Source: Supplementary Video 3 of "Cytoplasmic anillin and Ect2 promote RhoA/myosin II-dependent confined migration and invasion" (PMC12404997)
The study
The authors let human tumour cells migrate through collagen I-coated PDMS microchannels of different cross-sections, and study anillin and Ect2, two proteins best known from cytokinesis, during migration in confined spaces.

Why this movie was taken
It is one of four recordings (Videos 1-4) of live HT-1080 fibrosarcoma cells entering confining channels (10 µm wide, 3 µm high in the paper's definition). Serum in the top well sets up a chemotactic gradient. Three stacked panels show the same field: top, GFP-anillin (GFP-ANLN, green); middle, NLS-mCherry (red), a nuclear-targeted marker whose leakage into the cytoplasm is used to report nuclear envelope rupture; bottom, actin labelled with SPY650-FastAct (cyan). Confocal imaging; exposure was uniformly increased. The printed clock runs from 00:00 to 05:00; its unit is not printed, but is probably h:min, giving about 2 min per distinct frame. Scale bar 10 µm.

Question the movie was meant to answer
How are anillin and actin distributed in the cell, relative to each other, as it enters and moves along a confining channel?

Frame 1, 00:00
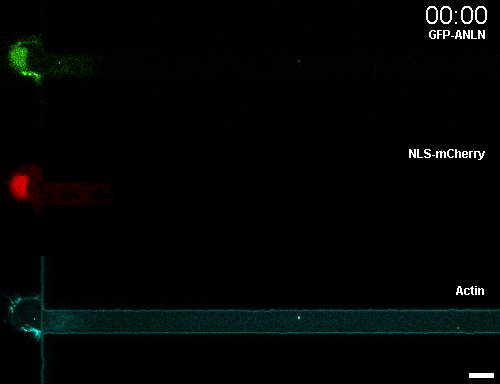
A human fibrosarcoma cell is threading itself into a channel about 3 µm high, drawn by serum. To get through, its actomyosin cortex must generate force while the front advances and the stiff, bulky nucleus deforms. Anillin is a scaffold known from cytokinesis, where it links F-actin, myosin II, septins and RhoA at the cleavage furrow. In interphase, most anillin is held in the nucleus, as is the RhoA activator Ect2. The experiment asks where anillin sits relative to actin in a squeezed, non-dividing cell, and NLS-mCherry tests whether nuclear rupture could release it.

The cell is partway in: its cytoplasm already fills nearly 30 µm of channel, while the compact, NLS-mCherry-bright nucleus waits outside the mouth. Much of the GFP-anillin is nuclear, but a second pool lines the cortex of the outside rear, brightest along one flank beside the entrance, where actin is also enriched. The advancing part has only faint, diffuse anillin and weak actin, so the cortex is already polarised toward the rear, probably marking contractile sites. The channel walls also carry the actin dye and should not be read as cortex. Dim cytoplasmic mCherry may be incomplete import or earlier leakage; one boosted-exposure frame cannot say which.

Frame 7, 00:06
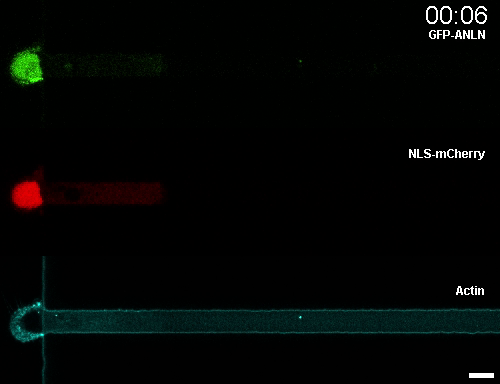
The cell is pushing its contents into the channel and has now brought its nucleus to the entrance. The front advances about 20 µm, most of it before 00:04, then slows just as the nucleus reaches the mouth. This timing suggests that the nucleus resists entry and hinders forward flow, though an uneven protrusion cycle could look similar.

Behind it, the outside body draws in: its flanks shrink and the spiky, sparse actin rim becomes a thick, granular crescent cupping the nucleus. Such a rear is probably contracting actomyosin squeezing cytoplasm forward. Anillin remains enriched there, its bright flank band now shortened against the corner of the mouth, while the front stays faint in both anillin and actin.

The nucleus looks larger and brighter in both NLS-mCherry and anillin, perhaps because it is flattening or moving into the focal plane. Cytoplasmic mCherry stays dim by comparison, so there is no sign of new rupture.

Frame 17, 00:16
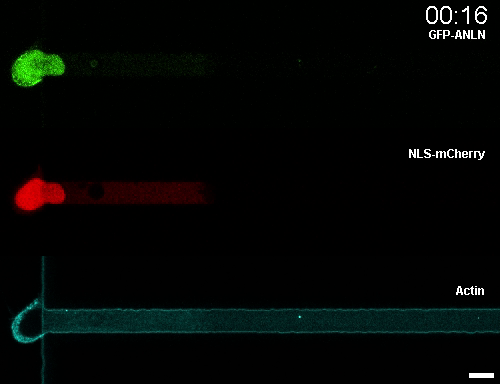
The nucleus is now squeezing into the channel. From about 00:12 its leading part bulges inside, reaching about 9 µm by 00:16, while its trailing part barely moves. It is therefore deforming into a large outer lobe and a narrower inner one with a waist at the mouth. The inner lobe's weaker NLS-mCherry probably reflects flattening under the low roof.

The cell front advances about 19 µm, slowest around 00:08–00:10 and faster as the nucleus enters. This supports the idea that the nucleus was hindering forward flow, though rear pushing and front pulling cannot be separated here.

Behind the nucleus, actin consolidates from a granular crescent into a smoother, continuous band, and anillin spreads from the corner patch into a rim around that rear. Together they fit a tightening cortex pushing on the nucleus. The front keeps only faint anillin, with a slight, transient enrichment at its tip.

Cytoplasmic mCherry rises slightly at most, without a sudden influx, so rupture is not evident.

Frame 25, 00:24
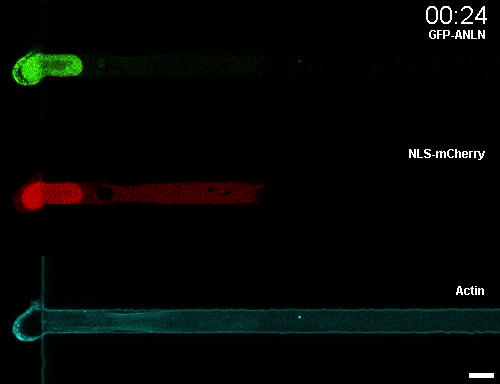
The nucleus keeps feeding through the entrance and has probably begun to leak. Its tip goes from about 9 to 16 µm inside at a fairly steady pace while its outer lobe shrinks; the front advances faster, by roughly 22 µm, so the cell is stretching. At 00:22 the tip puts out a tiny bud containing NLS-mCherry and anillin. By 00:24 NLS-mCherry has dropped about 12% in both nuclear lobes and risen about a fifth in the cytoplasm ahead, within one 2 min step. Nuclear anillin does not drop with it, so flattening or a focus change is an unlikely cause, and an opening at the leading tip fits better.

The nucleus's trailing edge has pulled about 3 µm away from the rear cortex, which hardly moves. The cytoplasmic gap shows that cortical anillin, distinct from the nuclear pool, follows the actin crescent. The cortex is therefore not pressing directly on the nucleus: rear contraction could act through cytoplasmic pressure, or the nucleus could be pulled.

Ahead of the nucleus, actin assembles into lengthwise bundles from about 00:20-00:22, as the cell narrows away from a wall there. This suggests tension between front and nucleus, making pulling plausible. Anillin is not visibly enriched on these bundles, so it does not mark all actin.

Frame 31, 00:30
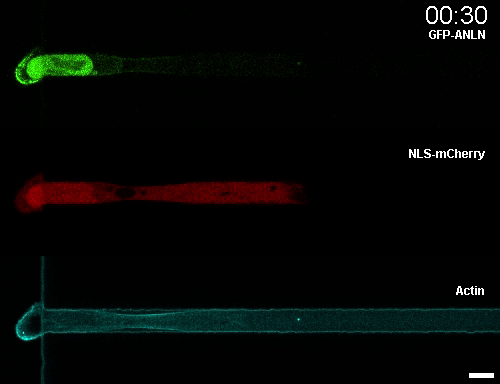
The squeezed nucleus keeps leaking at its leading tip, where it herniates. As that tip moves from about 16 to 20 µm inside the channel, a small bud shows again at 00:26. It swells to a 3-4 µm bleb by 00:28, filled with NLS-mCherry and anillin, and has largely collapsed by 00:30. In confined melanoma cells, membrane blebs filled with an NLS reporter and DNA burst and release both into the cytosol (PMC12933115), and the same sequence would fit here.

NLS-mCherry goes on falling in both parts of the nucleus while the cytoplasm ahead brightens, continuing the loss that began by 00:24; contrast across the envelope is nearly gone inside the channel by 00:30. The outer lobe stays brighter, probably because it is thicker.

Most anillin remains nuclear, perhaps because it is larger or bound, but a faint pool now spreads just ahead of the nucleus and outlines the cell's sides there. Faint anillin also lines the actin-bundled waist from 00:26, so my note that it is not enriched there needs softening. The rear cortical anillin preceded this rupture and persists, while the front advances another 16 µm.

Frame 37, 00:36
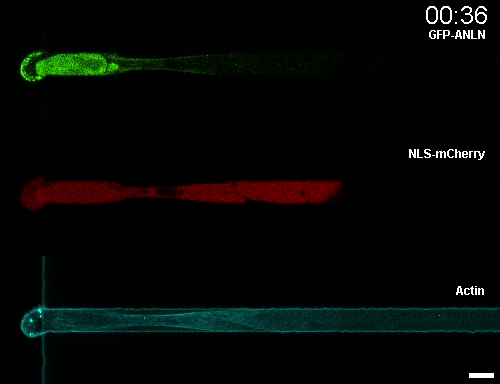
The nucleus has lost its ability to retain NLS-mCherry, which strengthens the case for rupture. Inside the channel, the marker no longer distinguishes nucleus from cytoplasm by 00:32. The outer lobe's excess fades almost completely by 00:36, though the lobe's shrinkage also contributes.

Near the earlier bleb site, a second herniation emerges at 00:34 and rounds up to about 4–5 µm by 00:36. It is rich in anillin but not in NLS-mCherry, so retained anillin is probably bound, perhaps to chromatin. Meanwhile, anillin increasingly outlines the sides of the waist, alongside thicker actin bundles fanning forward. Released anillin may be joining this cortex, although redistribution of cytoplasmic anillin is possible.

The front advances about 15 µm, the nuclear tip only 5–6 µm. Marker-excluding vesicles in the waist keep pace with the front, so stretching concentrates just ahead of the nucleus. The nucleus's trailing end nearly reaches the mouth as the rear rounds into a small cap, its anillin and actin becoming more punctate.

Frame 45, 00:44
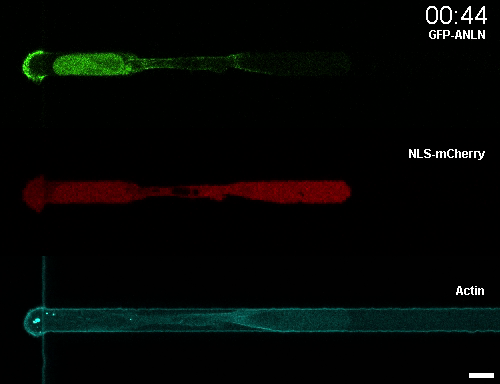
The nucleus has cleared the mouth and now outruns the front. Its trailing end sits about 4 µm inside, and the whole nucleus advances 6-7 µm, while the front gains only about 3 µm, mostly before 00:40, then stalls with a blunter tip. The vesicles in the waist moved with the front until 00:38, then almost stop, gaining only about 1-1.5 µm more by 00:44. The stretch between them and the nucleus therefore reverses into shortening as the nucleus closes in.

The rear cap moves only about 1 µm as the cytoplasmic gap widens, which rules out direct pushing by that cortex. Contraction of the waist may be drawing the nucleus forward, though pressure remains possible. The waist lengthens as the cell peels off the walls farther ahead, and actin condenses at its forward shoulder. By 00:44 anillin lines the waist and brightens at that shoulder, marking a second anillin–actin site besides the rear crescent. Bright actin puncta inside the rear lack matching anillin.

The second herniation disperses by 00:38, leaving irregular anillin at the nuclear tip. NLS-mCherry has not clearly reaccumulated, so nuclear retention has not recovered.

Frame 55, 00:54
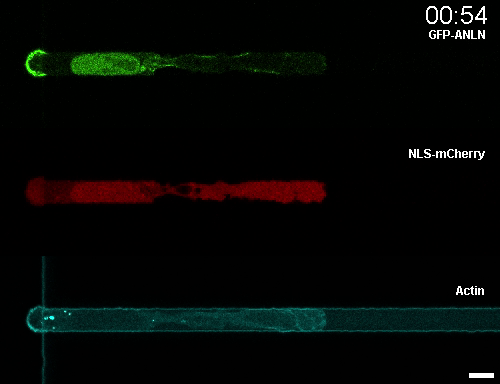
The cell has switched from extending to shortening, drawing in from both ends. Its front slips back slowly until about 00:48, then faster, retracting roughly 10 µm in all, while the nucleus still advances about 7 µm and the rear cap only about 1 µm. Opposite movements of front and nucleus support contraction between them, although elastic recoil after the front loses adhesion would look similar.

The vesicles ahead stay nearly still as the nucleus approaches them. The waist pinches to a thin, ragged neck just ahead of the nucleus but widens farther forward, probably as displaced cytoplasm refills it. Anillin lines the neck and both flanks of the forward shoulder, while the shoulder's actin disperses and a coarse actin meshwork appears in the retracting tip, where anillin rises only faintly. At the rear, anillin consolidates into a smooth crescent, still matching cortical actin.

The nucleus is probably starting to reseal: its NLS-mCherry rises by about a quarter while the front cytoplasm stays level. Nuclear anillin does not rise, so thickening is an unlikely cause and renewed import fits better. The marker now clearly exceeds the cytoplasm behind the nucleus but not yet the front.

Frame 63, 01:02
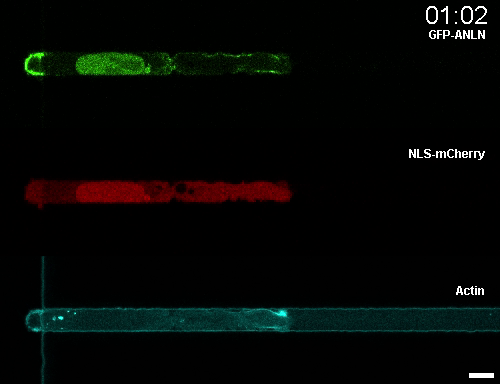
The cell is losing its front: the leading part collapses back about 14 µm, fastest until 00:58, while the nucleus advances only about 2 µm and the rear cap stays put. The vesicles ahead of the nucleus hardly move, so shortening now lies mainly between them and the tip. This weakens my picture of one contraction drawing front and nucleus together.

As the tip withdraws, its actin meshwork coarsens into puncta and gathers by 01:00 into one intense corner focus with a strand trailing rearward, probably contracting or collapsing actin, perhaps at a remaining adhesion. Anillin brightens along the flanks behind the tip but does not match that focus, so actin density alone does not set its position.

The ragged neck shortens to a pinch with anillin at its edges as cytoplasm fills the space next to the nucleus. The rear cap narrows, keeping its anillin crescent.

NLS-mCherry now outlines the nucleus at its leading end too, including a small anillin-containing bud, suggesting partial recovery of retention, though differences in thickness could contribute.

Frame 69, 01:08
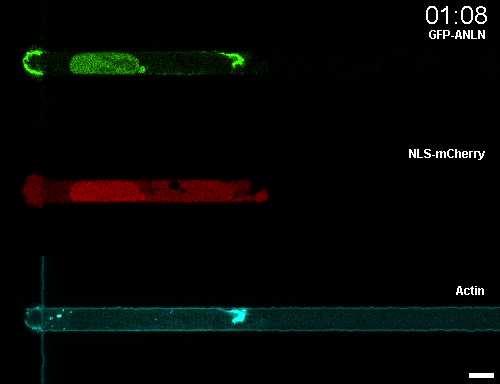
The cell's former front now looks like a contracting rear, and the flow of its contents reverses. The leading cortex retracts about 16 µm, accelerating after 01:04, while the nucleus and the vesicles ahead of it slip about 2–2.5 µm back toward the mouth. The rear cap swells and bulges beyond its anillin crescent by 01:06, as expected if contraction at the far end pressurises the cytoplasm.

Anillin now joins actin there: both lie along the flanks and in a band across the cell just behind the tip at 01:06, then collapse by 01:08 into one bright hook against a wall. This revises my last note, which had anillin missing the actin focus. Beyond it, a 5–6 µm knob of cytoplasm, poor in both proteins, stays attached by a thin thread, perhaps a pressure-driven bleb or a tip remnant being pinched off. The constriction recalls a cleavage furrow, but nothing indicates division.

The earlier pinch ahead of the nucleus is gone. NLS-mCherry still outlines the nucleus and its bud, without new leakage.

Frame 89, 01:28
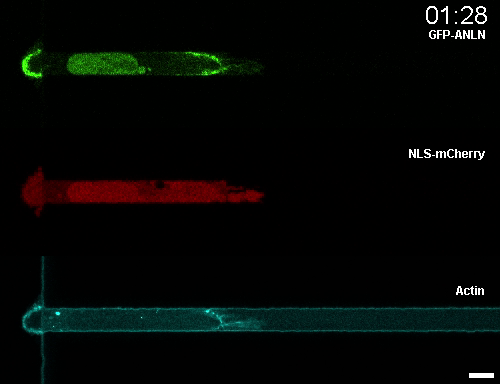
The cell now has an anillin–actin cortex at each end, with neither end clearly leading. Between 01:08 and 01:18 the front's contracted hook pulls back another 7–8 µm and opens into a continuous cup, pointed toward the old tip. The intense actin focus thins to a cortical line matching the anillin, then retraction largely stalls. Opposing tension at the two ends could explain this.

The nucleus slips about 2 µm rearward, then recovers slightly, while vesicles ahead close in on it. Outside the mouth, cytoplasm spreads along the wall around the anillin crescent, consistent with continued pressure toward the rear.

The knob was not pinched off, as I had suggested. It stays nearly fixed while its thread becomes a tail with actin strands and little anillin, probably an anchored retraction tail.

A second nuclear rupture is likely around 01:24: the leading bud shrinks abruptly and NLS-mCherry nearly evens out with the cytoplasm ahead, with slight contrast by 01:28. The front anillin cup formed before this leak, so it did not require it.

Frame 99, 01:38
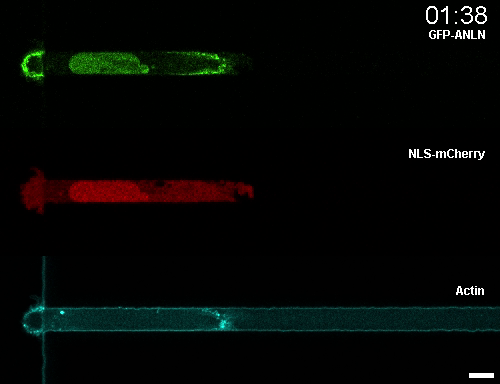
The cell is resealing its nucleus while it stays braced between two contractile ends. NLS-mCherry contrast returns from 01:30 and sharpens through 01:38: the marker dims in the cytoplasm ahead, while the nucleus and its leading bud are outlined again. Renewed import through a repaired envelope would explain this gradual recovery and supports a transient rupture around 01:24, although a change in cytoplasmic thickness could contribute.

The nucleus moves forward about 1 µm or less, and the front cup and rear cap barely shift overall, consistent with balanced tension. The tail beyond the cup holds until 01:32, then shortens by about 4 µm. Its actin strands compact into a bright clump at the cup's apex by 01:38, probably because the anchor I proposed is giving way. Anillin becomes clumpier there and overlaps the actin, while its flank lines reach farther back toward the nucleus.

Outside the mouth, the rear cortex blebs and heals. At 01:32 both anillin and actin thin at the crescent's apex as it bulges about 1 µm; by 01:34 they line it again. A second small bleb, flecked with anillin, stands beyond the crescent at 01:36, and a continuous crescent is back by 01:38. This fits cytoplasmic pressure breaking a weak spot that anillin and actin then rebuild. Both cortices therefore persist as nuclear retention recovers, so neither appears to require ongoing leakage.

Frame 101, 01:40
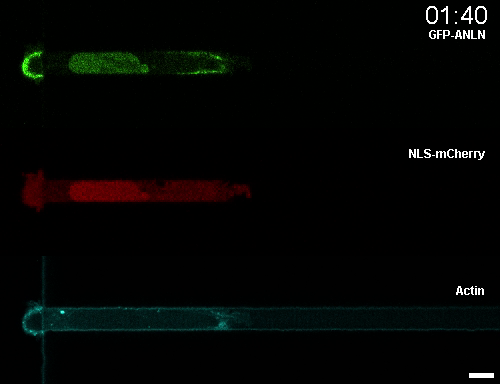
The cell holds still over these two minutes, with its forward cup, nucleus and rear crescent all in place. All three markers and the empty channel's dye dim together, more strongly deeper in the channel, while the cap outside does not, so fainter anillin and actin in the cup reflect imaging and not disassembly.

Allowing for that, the cup keeps its form: anillin still lines both converging flanks, and actin still has its compact clump at the apex beside one wall, with fine strands fanning into the tail. The tail tip slips back about 1 µm, so there is no renewed advance. Outside the mouth, anillin and actin keep the continuous crescent that re-formed after the blebs.

The nucleus does not move measurably. NLS-mCherry still outlines it and its bud, with as much contrast against the cytoplasm ahead as before, so recovered retention is holding. The cell remains braced at both ends, and nothing here points to relaxation of either cortex.

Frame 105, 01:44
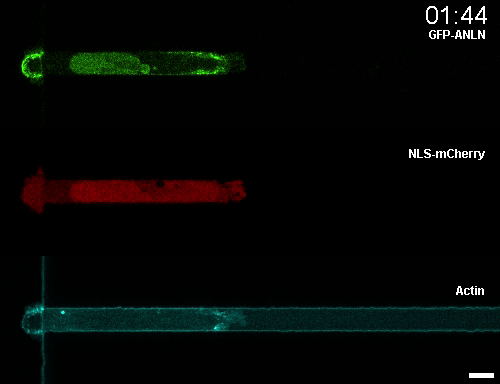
The nucleus has probably ruptured a third time, so the recovery of retention I described was brief. NLS-mCherry still outlines the nucleus and its leading bud at 01:42, but by 01:44 the cytoplasm ahead brightens abruptly, and the nucleus exceeds it by only about a quarter instead of about 70%. The cytoplasm behind stays darker, which suggests that the leak opens at the leading end and that the flattened nucleus, filling the channel, slows rearward mixing. The small anillin speck just ahead of the bud has lain there since about 01:10, so it does not herald this leak; it may be a fragment shed from an earlier herniation. The nucleus keeps most of the anillin it held before the leak.

At the forward cup, anillin still lines both converging flanks; it brightens along with everything else in the channel as the dimming passes, so this is not evidence of new assembly. Its actin focus is compact at 01:42, then becomes broader beside the wall, while strands fan into a tail that widens even as its tip slips back about 2 µm; cytoplasm is probably refilling it. The nucleus and rear cap barely move.

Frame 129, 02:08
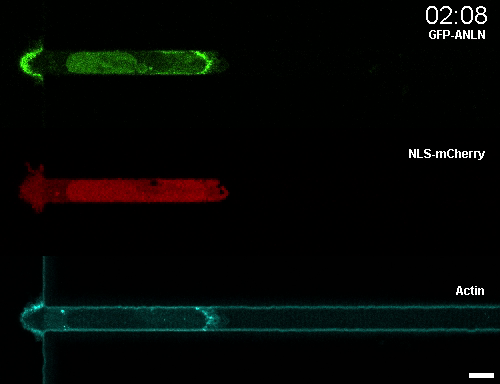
The cell is pulling in its former front again while its nucleus leaks and recovers in cycles. NLS-mCherry retention returns gradually from 01:48 to 02:02, sharply outlining the nucleus and leading bud. By 02:04 the bud has abruptly shrunk and the marker has nearly evened out with the cytoplasm ahead, making a fourth rupture likely. A small, irregular anillin bud is back by 02:08. The cytoplasm behind stays darker, again placing the leak at the leading end.

The forward anillin cup closes across its apex by 01:52 and retracts about 5 µm, becoming a smooth arc by 02:04. Anillin also spreads into patches and puncta behind the apex at 01:56-02:02, probably on the cortex facing the floor or roof, before the arc smooths. Actin's lateral clump gives way to a crescent matching that arc. Since the cup rebuilds while retention recovers, ongoing leakage does not explain it, though earlier-released anillin could contribute. The tail thins to strands by 01:48, so the refilling I proposed was brief; it then shortens into a blunt, anillin-poor cap, probably as its anchor releases.

The nucleus slips 1-2 µm rearward. The rear crescent persists and opens along the entrance wall, consistent with forward-end contraction driving contents backward.

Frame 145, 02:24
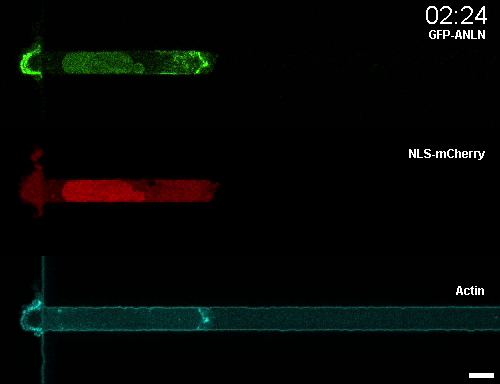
The cell is resealing its nucleus again after the fourth rupture, while both ends remain contracted. NLS-mCherry contrast returns from about 02:10-02:12 and sharpens through 02:24, as the cytoplasm ahead dims, consistent with envelope repair and renewed import. The leading bud rounds up to about 4 µm and holds both NLS-mCherry and anillin, so it is probably a sealed herniation, though its envelope may be weak enough to fail again.

The forward anillin cup loses its smooth arc, drawing to a point by 02:20 and becoming kinked by 02:24. Anillin patches and puncta are back behind the apex by 02:10-02:12 and coarsen by 02:24, without clearly matching actin; actin instead gathers into bright spots at the apex. This could be cortical clustering or partial disassembly.

The anillin cup shifts back about 3 µm, its actin less than 1 µm, and the tip cap about 4 µm. The nucleus slips nearly 2 µm rearward, while cytoplasm pushes irregularly along the entrance wall beyond the persistent rear anillin–actin crescent, fitting continued rearward pressure.

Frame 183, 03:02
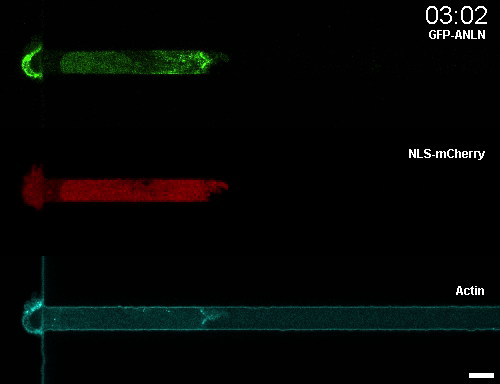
The nuclear envelope has failed twice more, first partly and then fully, probably at the leading bud I suggested was weak. The bud stays rounded and rich in NLS-mCherry through 02:36, then draws out into an anillin-tipped point at 02:42. From 02:46 the marker falls in the nucleus and rises ahead; by 02:48 most of the nuclear excess has gone, yet nucleus and bud stay faintly outlined, so this fifth rupture is probably small or soon plugged. The excess recovers only slightly by 03:00, then vanishes at 03:02, when the bud is no longer distinct in either marker. The cytoplasm behind stays darker. So weak a recovery suggests a fragile repair.

The forward cortex is being remodelled, not dismantled: anillin and actin re-form a matching arc at 02:30, before the leak, then it alternates between pointed and rounded. Anillin patches persist behind it, reaching nearer the nucleus by 03:02; released anillin may contribute. Beyond the cup, irregular anillin-poor, actin-stranded extensions come and go, reaching about 7 µm farther at 02:56 before partly withdrawing.

Motion reverses about when the fifth leak begins. The nucleus slips about 2 µm rearward until 02:46-02:48, then regains about 1.5 µm; the anillin arc retracts slightly until about 02:46, then moves 2-3 µm forward. The rear anillin–actin crescent holds while cytoplasm along the entrance wall draws in, consistent with easing rearward pressure, though whether leak and reversal are linked is unknown.

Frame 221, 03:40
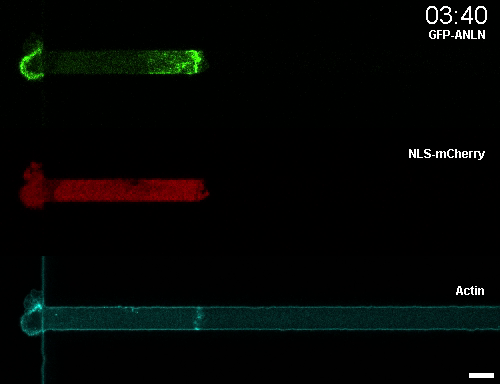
The nucleus is now losing its anillin during a leak that does not reseal. NLS-mCherry stays nearly even between the nucleus and the cytoplasm ahead throughout, unlike the earlier, briefer ruptures. Nuclear anillin falls fastest from 03:02 to about 03:14, by nearly a third, then more slowly, and by 03:40 about half is gone and the nucleus barely stands out. Meanwhile, anillin patches and fibrils thicken over the forward cortex, which gains about a fifth by 03:24, more than half of what the nucleus loses. Bleaching or degradation could dim the nucleus but would not by itself explain this gain, so nuclear anillin is probably escaping and binding cortex near the leak. The rear crescent changes little.

The anillin–actin cup swings between arc and point, then flattens by 03:40 into a band across the cell, about 3 µm farther back. Actin lines this band but not the patches behind it. The anillin-poor extension withdraws about 11 µm after 03:08.

The nucleus holds its place until about 03:24, then slips about 3 µm rearward as the forward band retracts, and anillin-poor lobes bulge beyond the persistent rear crescent, reviving the case for rearward pressure.

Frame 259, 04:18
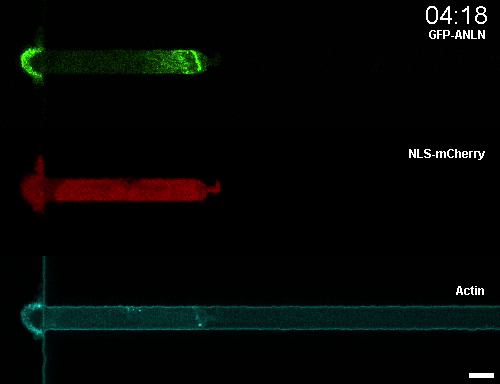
The cell has settled into a near standstill, braced between two anillin-rich ends while its nucleus stays leaky. The forward band, the rear cap and the nucleus's trailing end each shift by less than about 1 µm, so the nucleus's rearward slip has stopped. NLS-mCherry remains nearly even between the nucleus and the cytoplasm ahead, with no sign of recovered retention. Nuclear anillin stays low without a clear further fall, so most of its releasable pool has probably already left.

Forward anillin reorganises without being lost: the ragged band smooths into a continuous arc by 04:12, with the patches still behind it. Actin there thins to a faint line and a few spots, so anillin outlasts dense actin at this end. Beyond the arc, thin anillin-poor extensions appear and withdraw, none producing advance.

At the rear, anillin and actin thicken together into a more symmetric crescent spanning the mouth. The bulging lobes shrink to narrow strips along the entrance wall, probably as this cortex strengthens or rearward pressure eases.

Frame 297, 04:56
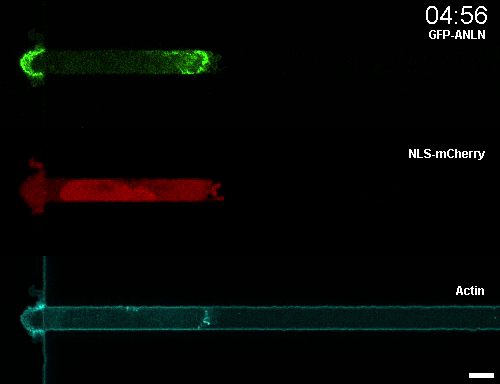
The nucleus is regaining its barrier after the long leak, so "does not reseal" was too strong. From about 04:24 NLS-mCherry begins to rise in the nucleus relative to the cytoplasm ahead, exceeding it by about 10% at 04:36 and 20% by 04:42 to 04:56, when the nucleus is outlined again, with a narrower leading part along one wall. This fits envelope repair and renewed import, although retention is still incomplete. Nuclear anillin does not visibly recover with it, so released anillin is probably held at the cortex or reimported slowly.

The standstill eases slightly: between 04:30 and 04:42 the nucleus shifts forward about 2-3 µm, and the forward anillin boundary gains about 3 µm, mostly by 04:40. The rear cap stays put, so the cell lengthens slightly. The forward arc breaks into irregular patches around 04:50 and re-forms as a rounded, uneven rim by 04:56, when actin condenses into bright apical spots matching it only partly. Anillin-poor extensions still flicker beyond it. At the rear, anillin and actin keep their shared crescent, so both cortices persist as the leak subsides.

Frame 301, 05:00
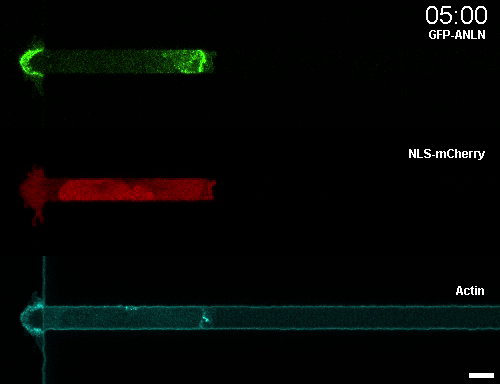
The cell ends the recording stalled and polarised at both ends, tightening its forward cortex slightly instead of resuming advance. By 04:58 the uneven forward anillin rim has gathered into a stronger, flatter band across the cell, which sits about 1-1.5 µm farther back by 05:00. Actin's spots condense there into one compact focus that overlaps only part of the band. The anillin-poor extension beyond it withdraws about 3 µm, and the nucleus slips back by no more than 1 µm, so the forward cortex gives up roughly a third of the small gain I described.

At the rear, anillin and actin still share their crescent, while an anillin-poor protrusion lengthens along one side of the entrance wall, perhaps driven by pressure.

NLS-mCherry still outlines the nucleus, so partial retention holds, yet nuclear anillin stays low. Across the movie, anillin thus marks both retracting or restrained ends, usually but not always with dense actin. Cortical anillin preceded rupture, although leakage probably enlarged the forward pool later; whether anillin causes the contraction is untested here.

